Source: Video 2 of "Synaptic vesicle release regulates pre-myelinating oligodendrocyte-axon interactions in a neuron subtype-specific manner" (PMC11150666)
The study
The authors image the spinal cord of living zebrafish larvae to follow how process extensions of pre-myelinating oligodendrocytes meet axons, and test whether synaptic vesicle release plays a part, using tetanus neurotoxin light chain to block it.

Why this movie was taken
It is a control example, without the toxin, from the time-lapse data on contacts with single axons. Larvae are 3 days old, paralysed with a neuromuscular blocker and embedded in agarose. Magenta is sox10:mRFP, labelling oligodendrocyte processes; green is membrane-tethered EGFP in a scatter-labelled phox2b+ reticulospinal axon. Top panel: merge; middle: magenta alone; bottom: green alone. The authors count magenta-green overlap in the same z-plane as an interaction. Paper images are lateral views, anterior left, dorsal up. Frames are 1.5 min apart; the printed clock (min:s) runs from 00:00 to 58:30. Scale bar 2 µm.

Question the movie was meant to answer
How do oligodendrocyte processes behave where they meet this axon, and does their overlap with it change over time?

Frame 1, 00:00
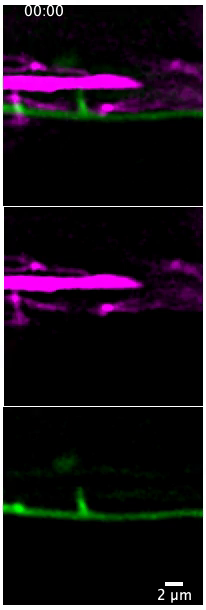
In the larval spinal cord, pre-myelinating oligodendrocytes extend thin, probably actin-driven processes that touch axons, then retract or stabilise; a few stabilised contacts go on to wrap and become myelin sheaths. Reticulospinal neurons send their axons from the hindbrain down the cord. In other work, tetanus toxin expressed in individual spinal neurons reduced their selection for myelination and the length of new sheaths on them [PMC11427734]; whether release also acts on the earlier contacts is what this study tests. Here release is intact, so the movie should show normal contact behaviour.

A brightly labelled phox2b+ axon runs lengthwise as a smooth EGFP shaft, bearing a short side protrusion about 3 µm long, which could be a filopodium or a young collateral branch. Just dorsal to it (taking the paper's orientation), sox10:mRFP fills a thick, straight, tapering profile, probably an early sheath or stout process along a neighbouring axon. Very faint EGFP lines flank that profile, so its axon may be dimly labelled rather than unlabelled. The profile does not follow the bright axon, which is not visibly ensheathed.

Finer oligodendrocyte processes already reach this axon. Toward the anterior end, one crosses it and overlaps a bright local swelling of the axon, possibly a varicosity. Posterior to the protrusion, a process with a bulbous end lies against the shaft with slight overlap. Overlap at this resolution means close proximity, not proven membrane contact, and one frame cannot show whether either is stable.

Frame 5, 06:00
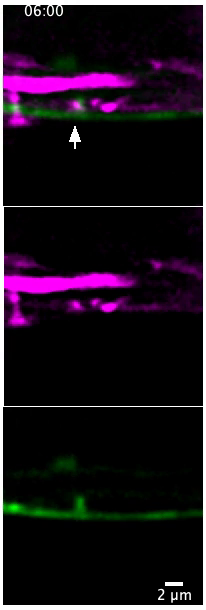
An oligodendrocyte process has made a new contact with the axon at its side protrusion. At 00:00 a fine process ran along the axon from the anterior crossing but ended short of the protrusion. By 03:00 a compact sox10:mRFP spot sits at the protrusion's anterior base, faintly linked to that process. It persists through 06:00, when it overlaps the EGFP more strongly and lies slightly higher on the protrusion. This is probably an actin-driven tip that found the axon and paused, although the link has faded by 06:00, so its parent process is uncertain.

The axon changes too: its protrusion shortens from about 3 to 2 µm by 01:30, before overlap appears, so this contact probably did not trigger the shortening. Partial movement out of the focal plane could also contribute.

The posterior bulbous process enlarges, becomes lobed, then breaks into smaller spots without clearly reaching the protrusion, suggesting active remodelling. The anterior crossing persists, so contacts already differ in stability.

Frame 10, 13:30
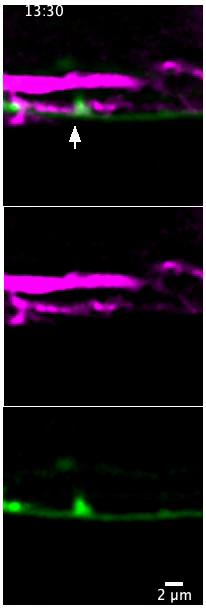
The oligodendrocyte's contact at the axon's side protrusion weakens but does not clearly break, and is then reinforced from both sides. The compact sox10:mRFP spot fades sharply by 07:30, yet a faint mRFP signal remains on the protrusion, well above that on bare shaft farther posterior, and the authors' arrow stays in place. Meanwhile the posterior fragments become one compact body. By 10:30 this body has enlarged and abuts the protrusion, overlapping its EGFP, so the earlier break-up was probably membrane redistribution or movement out of focus rather than loss.

A faint strand along the axon from the anterior crossing also strengthens. By 12:00 it forms a nearly continuous bridge past the protrusion to the posterior body. By 13:30 its anterior part is brighter and overlaps much of the shaft, while the posterior body has shrunk, yet overlap at the protrusion is broader than before. Membrane or cytoplasm may be shifting along one process, or a second process may be taking over as the first withdraws; the frames cannot decide.

The protrusion survives at roughly 2 µm. Sustained overlap could mean adhesion at this site, but several processes crowding past it would look similar, and no wrapping is visible.

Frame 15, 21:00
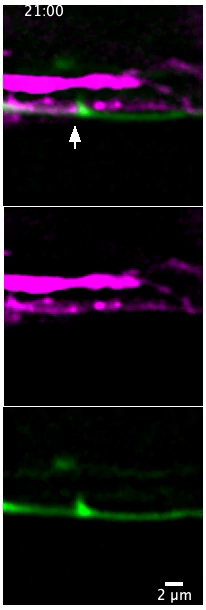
The oligodendrocyte keeps its overlap with the axon's side protrusion while the membrane supplying it is rearranged. The strand from the anterior crossing is continuous at 15:00, thins by 16:30, and has broken by 18:00 into a short piece tilted off the axon and a faint strand nearer the shaft. This lower strand then strengthens, and by 21:00 sox10:mRFP overlaps the EGFP almost continuously from the crossing to a bright spot at the protrusion's anterior base. One process may have retracted while another extended, or a single process may have resettled onto the axon. Higher EGFP signal at 21:00 exaggerates the overlap, but the strand's new position is visible in mRFP alone.

The posterior body swells around 18:00–19:30, then resolves into two beads beside the protrusion with little overlap. Contact therefore shifts from the posterior to the anterior side of the base without a visible gap in time. The ventral arm of the anterior crossing also fades by 21:00, while the axon's protrusion persists at about 2 µm.

An interaction can thus outlast the shape of any one process, which fits handover between processes or continual remodelling of an anchored one. Longer apposition could precede stabilisation, but wrapping is not shown.

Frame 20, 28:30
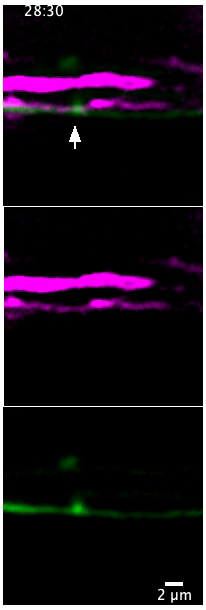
The oligodendrocyte strand stays along the axon's shaft while membrane within it keeps shifting, and its overlap with the side protrusion weakens without being lost. The sox10:mRFP spot at the protrusion's anterior base fades by 22:30, and signal there is weakest at 25:30, at about half its 21:00 level. By 28:30 a thinner, nearly continuous strand spans the protrusion's base toward the posterior body, whose beads have merged into an elongated swelling. The strand's continuity recovers more than its strength, and separate processes could still be meeting at the base. EGFP dims overall, so mRFP position is the safer guide.

The axon's protrusion briefly lengthens to about 3 µm at 25:30, with weak overlap along it, then shortens by 27:00. This looks like filopodial probing, although focus could contribute. It occurs while overlap is at its weakest here, so strong contact is not needed for the axon to extend. The anterior crossing's ventral arm also returns, then weakens by 28:30.

The neighbouring thick profile advances posteriorly by about 1.3 µm, mostly by 24:00, consistent with elongation of an early sheath or process. The labelled axon shows no clear wrapping.

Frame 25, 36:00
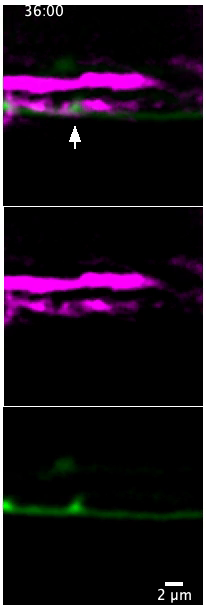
Oligodendrocyte membrane beside the axon reorganises from a thin longitudinal strand into short branches and thicker local pads, while overlap at the side protrusion strengthens and holds. At 30:00 a sox10:mRFP spot brightens at the protrusion's base. At 31:30 a fine mRFP link spans the gap between the thick neighbouring profile and the strand, about 1.5 µm anterior to the protrusion. It weakens at 33:00, as membrane brightens at its foot, then becomes a tapering peak by 34:30, when the strand again runs beneath the protrusion to the posterior body. This may be a filopodial branch, or a sign that both structures belong to one cell; the frames cannot prove continuity.

By 36:00 the strand has broken into patches, with a gap anterior to the protrusion, but mRFP now covers the whole base and the posterior body elongates beside it. The contact site thus persists while the membrane feeding it changes form, as expected if the process is held at this point but still actively remodelling. Crowding by nearby processes remains an alternative.

The protrusion stays short and leans posteriorly by 36:00, compatible with continued motility. The labelled shaft still shows no clear wrapping.

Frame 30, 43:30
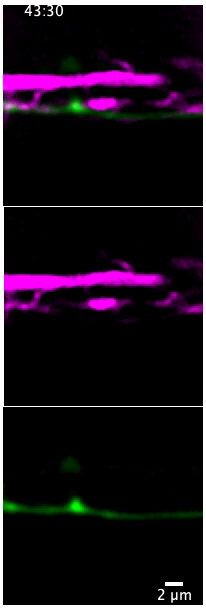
The oligodendrocyte releases the axon's side protrusion, ending overlap that had lasted without a visible break from 03:00 to 42:00, about 39 minutes. The gap seen in the strand at 36:00 closes by 37:30, when overlap at the base is weaker; a thin sox10:mRFP strand then lies along the shaft up to the base, where overlap strengthens again to 40:30. It thins by 42:00, and by 43:30 the base is almost free of mRFP and the authors' arrow is gone. The axon's EGFP stays bright there, so the loss is not simply the axon leaving focus. Retraction of a process that never became a wrap fits best, though the process itself could have moved out of plane. Membrane still overlaps the shaft farther anterior, so the release is local.

The axon sends out a fine extension at 40:30, reaching about 5 µm from the shaft across the level of the thick profile, then loses it by 43:30. The extension coincides with strong overlap just before release, but one instance cannot show cause. The posterior body splits into beads, then re-forms beside the protrusion with little overlap.

Meanwhile a branch links the thick profile to the strand farther anteriorly, and that profile advances by roughly half a micrometre to 1 µm. Membrane is thus retained nearby while this contact lapses.

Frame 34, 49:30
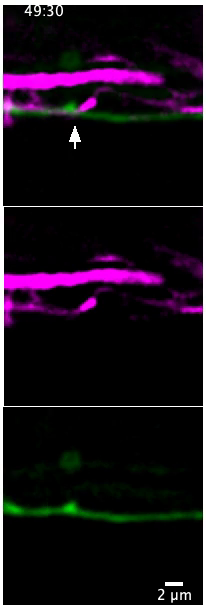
Oligodendrocyte membrane re-engages the axon at its side protrusion after a lapse of several minutes. From 45:00 to 48:00 the base carries almost no sox10:mRFP, although EGFP there remains visible; the strand still lies along the shaft anterior to it and ends short of the base. Meanwhile the posterior body tilts, with its lower end toward the axon, shrinks, and moves about 2 µm anteriorly, mostly after 46:30.

By 49:30 its lower end meets the strand at the base, where the authors place an arrow again and mRFP overlaps the EGFP. A thin process arches from the body's other end toward the thick profile. This may be one process pulled taut and anchored at the axon, or two processes meeting; continuous signal cannot decide. Return to the same site so soon suggests that release did not end interest in it, or that nearby processes simply had little distance to cross.

The protrusion stays short, so no long extension precedes this contact. The anterior crossing's ventral arm returns, while the thick profile stops advancing, so local probing continues without sheath elongation next door. Wrapping is still not visible.

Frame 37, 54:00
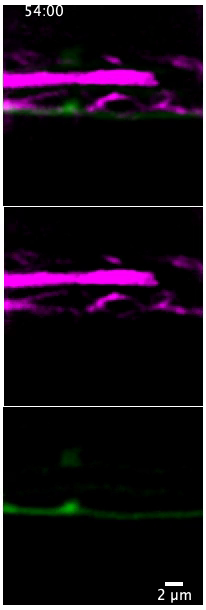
The oligodendrocyte process repeatedly releases and re-engages the axon at its side protrusion, each change taking no more than one 1.5-min frame. By 51:00 the posterior body has shrunk to a compact sox10:mRFP bead just off the base. By 52:30 it has become a taut oblique process joined to the anterior strand beneath the protrusion, where overlap is strong and the arrow returns. By 54:00 its lower end sits about 1 µm posterior to the base, its membrane has thickened along the arch, and the strand on the axon is weaker. Cytoskeleton-driven retraction could explain this withdrawal, though a focus shift may contribute.

At 51:00 the arch also runs posteriorly toward membrane near the axon, so this side may be a separate process meeting the strand rather than its continuation. Anteriorly, a thin branch rises from the strand toward the protrusion's dorsal side, perhaps a new probe.

The protrusion persists, slightly taller at 51:00 and broader by 54:00. Even this strong bridge did not stabilise, and no wrapping is visible.

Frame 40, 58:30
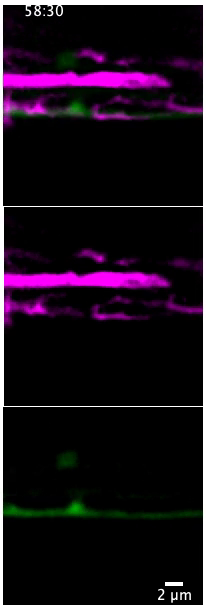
Oligodendrocyte processes touch the axon's side protrusion once more, then overlap lies mainly on the shaft on either side. At 55:30 a sox10:mRFP spot overlaps the protrusion's anterior base, where the arrow returns, while the posterior process condenses into a bright club. EGFP is brighter in that frame, but the spot shows in mRFP alone. By 57:00 it has gone, leaving bright membrane nearly 4 µm anterior and a shrunken posterior process.

By 58:30 a posterior process lies along the shaft for several micrometres, starting about 2 µm behind the protrusion, on a stretch that had carried little mRFP before. A weak strand overlaps the base again. Cytoskeletal retraction and re-extension probably drive these changes, though focus may contribute. The neighbouring thick profile resumes its advance, by roughly 1 µm, mostly after 57:00.

Over the hour, contact at this protrusion has two regimes: overlap lasting about 39 minutes while the membrane around it remodelled, then a lapse followed by bouts seen in one frame each at 49:30, 52:30 and 55:30. The new apposition's fate is unknown, and no contact visibly becomes a wrap. Without the toxin-treated comparison, this movie cannot show whether vesicle release matters.

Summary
Pre-myelinating oligodendrocytes sample axons with thin, motile processes; other work in this tissue finds that about 80–90% of early ensheathments disappear [PMC10198724]. Here processes meet one reticulospinal axon, and one meeting, at a side protrusion, is long-lived. A sox10:mRFP spot touches the protrusion by 03:00. Overlap there weakens at 07:30 and around 25:30 but does not visibly break until after 42:00, about 39 minutes, and the authors' arrow marks the site in every frame of that span. During it the spot gives way to a strand along the shaft, which thins, branches and breaks into patches, so the contact outlasts the form of the process. Overlap is almost gone at 43:30 and stays minimal until 48:00, then returns in single frames at 49:30, 52:30 and 55:30. By 58:30 a posterior process lies along the shaft. Cytoskeleton-driven extension and retraction probably drive this, although focus shifts may contribute. The axon's protrusion is also motile, shortening early and extending briefly at 25:30 and 40:30. A thick neighbouring profile, probably an early sheath or stout process, advances posteriorly by about 3 µm net, unevenly. The labelled axon shows no clear wrapping.

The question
The movie answers in part. At the protrusion, overlap is absent at 00:00, present throughout 03:00–42:00, nearly lost at 43:30–48:00, intermittent from 49:30 and weak at 58:30. Oligodendrocyte processes can therefore hold one site for tens of minutes while remodelling, then release and revisit it. This fits the supplement, which presents Video S2 as an example of a stable interaction, if the file number is right. In the companion control movie of forming and retracting contacts, arrowed bouts on bare shaft last about 15 and 5 minutes. The anterior crossing is also persistent, and the shaft between it and the protrusion keeps overlap from about 12:00 to the end, so contacts on one axon differ in stability. The frames do not establish membrane contact, whether one process or several in turn held the site, or whether any contact becomes myelin. One control axon also cannot show whether vesicle release matters; that needs toxin-treated axons and many contacts.

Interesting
First, the protrusion holds overlap for about 39 minutes, while shaft 4–7 µm behind it carries almost none until the end. It could carry adhesive or secreted cues, or simply lie in a crowded path, since the shaft anterior to it is covered too. Persistence is clear, but preference is uncertain. Contact lifetimes could be compared with those at matched bare shaft, then again after laser removal of the protrusion.

Second, the release at 43:30 was followed by brief returns. In other zebrafish work, oligodendrocytes ensheathed the same stretch of axon two to three times on average before a stable sheath formed, and stabilised more often when the process kept touching the axon [PMC10198724]. Returns here might be an earlier version of that behaviour, but no wrap is seen and the returning process is not shown to be the same one. My confidence is low. Single-cell oligodendrocyte labelling, with a synaptophysin or vesicle-release reporter in the axon, would test identity and whether release sites hold contacts.

Third, the thick profile advances while finer processes beside it turn over, and links join them at 31:30 and around 43:30. One cell may extend a committed process while still probing nearby axons. Its net advance of about 3 µm in an hour exceeds reported nascent sheath growth, about 0.1–0.6 µm per hour on average and up to 1.7 [PMC7523326], which makes a process or very early extension more likely than a settled sheath. The advance is fairly certain; shared identity is not. Finer z-sampling and imaging for a further day could resolve identity and fate.

